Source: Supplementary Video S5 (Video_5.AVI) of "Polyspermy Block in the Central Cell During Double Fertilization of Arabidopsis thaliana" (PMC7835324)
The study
A pollen tube delivers two sperm cells between two female gametes, the egg cell and the central cell. The authors damage chosen cells inside the ovule with a femtosecond pulse laser, or use mutant pollen carrying extra sperm cells, then film how the sperm cells are distributed.

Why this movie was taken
It is one example from the ovules whose egg cell nucleus was laser-irradiated (880 nm, 2-3 h after pollination) in a semi-in vivo assay, imaged from about 5-6 h after pollination. Magenta: sperm nuclei (HTR10-mRFP). Green: female gametophyte nuclei (H2B-GFP). The embryo sac outline is visible, probably by autofluorescence at the boundary between central cell and nucellus. Single panel; spinning-disc maximum projections of seven planes 3 µm apart, every 5 min, 0-60 min on the printed clock. Here 0 min is the onset of imaging, not pollen tube discharge. Scale bar 20 µm. Movement of a sperm nucleus toward a female nucleus is read as gamete fusion; immobility at the release site as no fusion.

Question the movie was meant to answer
Where does each sperm nucleus go when the egg cell nucleus has been irradiated?

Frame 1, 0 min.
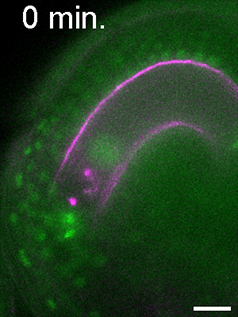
This is an Arabidopsis ovule, with the embryo sac curving through it. At the sac's micropylar end sit two synergids, which receive the pollen tube, then the egg cell, then the large central cell. Normally a tube bursts into one synergid and releases two sperm cells, which pause between the female gametes. One then fuses with the egg to start the embryo and the other with the central cell to start the endosperm. In earlier work, sperm nuclei were moved to their female partners by the female cell's F-actin after fusion, which is why nuclear movement can serve as a readout. Irradiating the egg nucleus asks whether an injured egg still takes a sperm, and whether the central cell's fertilization depends on it.

Discharge has already happened: two HTR10-mRFP sperm nuclei lie inside the sac, already about 17 µm apart. One is close to the broad, faint H2B-GFP nucleus that is most likely the central cell's, so it may already have entered that cell. The other, compact and brighter, remains nearer the micropyle, beside bright GFP patches that probably mark synergid nuclei or damaged material. No clear egg nucleus stands out between them, as expected after irradiation, though a projection cannot prove its loss. Whether either sperm has fused needs the coming movement.

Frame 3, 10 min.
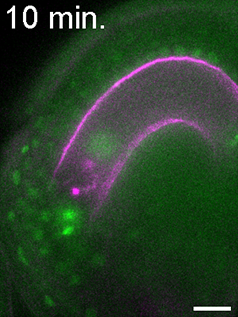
Both sperm nuclei now shift deeper into the sac, so neither looks plainly stranded at the release site. The ovule itself drifts slightly, but relative to its surrounding nuclei each sperm nucleus advances about 4 µm. The leading one closes by about 3 µm on the H2B-GFP nucleus taken to be the central cell's. Its HTR10-mRFP signal also becomes dimmer and more spread out. That would fit a nucleus already inside the central cell whose chromatin is starting to loosen, though a move in depth could look the same, and it has not yet reached the female nucleus.

The trailing nucleus stays compact and bright. It holds beside the micropylar GFP patches for the first five minutes, then moves roughly 4 µm away from them. Such a delayed start is what F-actin transport after fusion might produce, but the step is short, and passive displacement is possible. With no clear egg nucleus as a target, its path cannot yet say whether the egg or the central cell has received it.

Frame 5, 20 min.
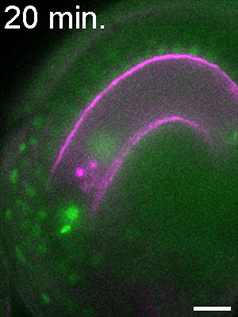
The trailing sperm nucleus is now travelling steadily toward the central cell. It moves about 9 µm away from the micropylar GFP patches in ten minutes, with the larger step in the first five. The patches barely move with the drifting ovule, so drift cannot explain this. By the movie's criterion, this sperm has very probably fused with a female gamete, whose F-actin would be carrying its nucleus.

The leading nucleus advances only about 1 µm, so the trailing one comes to within about 8 µm of it. In the study's unirradiated ovule the sperm nucleus kept by the egg went the other way, about 3 µm toward the micropyle, so this chalazal run and the convergence favour both sperm being in the central cell. However, the egg nucleus normally lies near the chalazal end of the egg, close to this region, and with neither membrane visible, one sperm could still be inside the egg.

The leading nucleus looks sharper again but regains only part of its lost HTR10-mRFP signal. A change in depth probably explains some of the earlier dimming, without excluding chromatin loosening. Neither nucleus has reached the H2B-GFP nucleus.

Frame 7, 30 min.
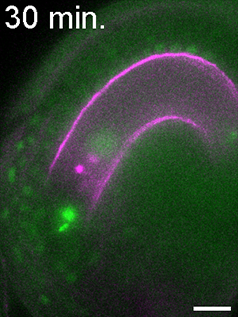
The two sperm nuclei now behave differently: the leading one keeps approaching the central cell nucleus, while the trailing one has nearly stopped. The leading nucleus gains about 1-2 µm on the H2B-GFP nucleus, in small steps, and now lies at its micropylar edge. That strengthens the case that this sperm has fused with the central cell. Its HTR10-mRFP signal is again broader and fainter, this time over two successive time points. In another egg-irradiated ovule of this study, the sperm nucleus that reached the central cell nucleus faded in the same position while its unfused sister stayed bright. Loosening of its chromatin before nuclear fusion is therefore plausible, but so is a shift in depth, and the two nuclei have not visibly merged.

The trailing nucleus stays compact and roughly 18-19 µm from the central cell nucleus; most of its small displacement matches the drift of the sac. Its gap to its sister widens by only about 1 µm, mainly because the leading nucleus moved on. A pause alone does not tell which cell holds it: it may have reached the irradiated egg's nucleus, now too faint to see, or be waiting inside the central cell on its way to that nucleus.

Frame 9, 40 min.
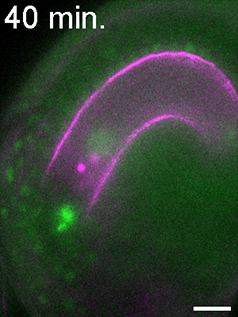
The sperm nuclei have both almost stopped advancing, but they now differ in state as well as position. The leading nucleus stays at the micropylar edge of the central cell nucleus, about 9 µm from its centre, with no visible merging. Its HTR10-mRFP signal remains broad and faint at both new time points, while its neighbour stays bright and compact, so bleaching alone is unlikely. Sperm chromatin loosening beside the central cell nucleus is now a better guess, although nuclei in the surrounding integument are blurring, so a shift in depth remains possible.

The trailing nucleus still lies about 8-9 µm from the leading one and roughly 17 µm from the central cell nucleus, which has itself begun to edge across the sac toward it. Allowing for ovule drift, both sperm nuclei shift only about 1 µm together, mostly across the sac. Their shared small movement gives no sign that they lie in different cells, so this longer arrest does not decide between the egg and the central cell. Its compactness is not decisive either: in this study an unfused sperm nucleus stayed compact for 30 minutes, but this one has already run far from where it started, so it is unlikely to be simply stranded.

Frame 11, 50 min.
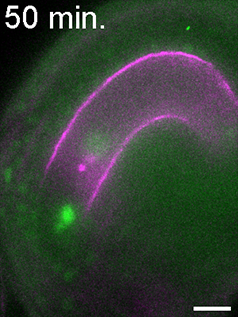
The central cell's contents now do most of the moving, and the trailing sperm nucleus begins to dim. The central cell's broad H2B-GFP nucleus and the faint leading sperm nucleus each shift about 2-3 µm, more than the sac wall drifts, while the trailing sperm nucleus holds almost still. Moving roughly together, with their spacing hardly changed, fits two nuclei sharing the central cell's cytoplasm. No merging shows.

The trailing nucleus remains fairly compact but loses roughly a fifth of its HTR10-mRFP signal, mostly in the first five minutes. In the study's unirradiated ovule both fused sperm nuclei dimmed strongly, while those still in nearby pollen tubes stayed bright. Dimming here could therefore mean that it too has fused, although the micropylar GFP patches also blur, so some may reflect depth. It is now about 15 µm from the central cell nucleus and about 7 µm from its sister, down from roughly 17 and 8-9 µm, mainly because those two came toward it. It has not resumed its own run. Without a visible egg membrane or nucleus this approach cannot settle which cell holds it, but it keeps the central cell fully possible.

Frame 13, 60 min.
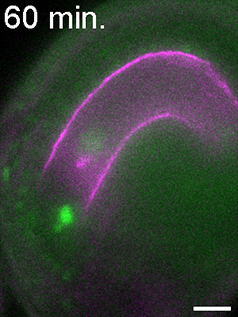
The trailing sperm nucleus is moving again and losing its compact form, which fits a fused nucleus heading for the central cell's better than one settled in the irradiated egg. Over ten minutes it moves about 2 µm farther from the micropylar GFP patches and closes on its sister from roughly 7 to 4-5 µm, until their HTR10-mRFP signals nearly run together. Its own signal becomes dimmer and irregular at both time points. Chromatin loosening could explain this, as guessed for its sister, but so could a change in depth or bleaching.

The central cell nucleus also shifts another 2-3 µm toward the trailing nucleus, which now lies about 13-14 µm from it. Neither sperm nucleus visibly merges with it.

So neither sperm stayed at the release site, and by the movie's criterion both probably fused. One very likely entered the central cell. The other has moved some 13-16 µm toward the chalaza within the ovule, opposite to the short micropylar shift of the egg's sperm nucleus in the study's unirradiated ovule, and now sits almost against its sister. The central cell has therefore probably taken both and become polyspermic, though unseen membranes leave residence in the damaged egg formally possible.

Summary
In Arabidopsis double fertilization, the pollen tube releases two sperm cells between the egg and the central cell. In earlier work, F-actin of the fused female gamete carried each sperm nucleus to its partner (PMC6491811). Here discharge preceded imaging. At 0 min both HTR10-mRFP nuclei lay in the sac, the leading one about 15 µm from the presumed central cell nucleus and the trailing one about 32 µm. The trailing nucleus waited about five minutes, then ran toward the chalaza, coming within about 19 µm by 20 min. It then almost stopped until 50 min. The leading nucleus crept to the central cell nucleus's micropylar edge by 30 min and became broad and faint. From about 35 min, and mostly from 40 to 60 min, the central cell nucleus shifted toward the trailing one. From 45 min the trailing nucleus dimmed, and by 60 min it had closed on its sister, about 13-14 µm from the central cell nucleus, and was irregular. Neither visibly merged with the central cell nucleus.

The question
Both sperm nuclei moved toward the central cell nucleus, so by the movie's criterion both probably fused, and most probably both with the central cell. The leading one very probably entered it by 0-30 min. For the trailing one, three things favour the central cell: a drift-corrected chalazal journey of about 13-16 µm, the renewed approach to its sister at 50-60 min, and the absence of any visible egg nucleus where it paused. In the study's unirradiated ovule, the egg's sperm nucleus instead shifted about 3 µm toward the micropyle; in another egg-irradiated ovule, the second sperm stayed unfused, compact and bright at the release site. The authors likewise describe this ovule as having both sperm nuclei in the central cell, an exceptional case of polyspermy. So a damaged egg need not stop central cell fertilization, and this central cell apparently did not exclude a second sperm. Membranes are unseen, nuclear fusion is not reached, and one exceptional example cannot show how often this happens or that irradiation caused it.

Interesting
First, the leading sperm nucleus lost over a third of its signal by 10 min and stayed broad and faint from 25 min, while the trailing one stayed bright and compact until about 40 min. Both fused nuclei also dimmed in the unirradiated ovule, while sperm in nearby tubes stayed bright, so chromatin loosening or HTR10 loss after fusion is plausible, with the sister's delay reflecting later fusion. Confidence is moderate, since depth also changes here. Full z-stacks, plus a paternal histone-replacement reporter, would test it.

Second, the trailing nucleus ran, paused, then moved again. It might have been waiting behind its sister within the central cell, or caught in a slower F-actin region. Confidence is low. Imaging F-actin with egg and central cell membrane markers would show which cell held it, and disrupting central cell F-actin should block the run if it occurs there.

Third, the central cell nucleus shifted about 4-5 µm beyond sac drift after 40 min, mostly across the sac, with the leading sperm nucleus moving in the same direction. The female nucleus may take part in the meeting, or the shared cytoplasm may carry both. Confidence is low to moderate, because its H2B-GFP is faint. Tracking it in unfertilized and normally fertilized ovules would test this.

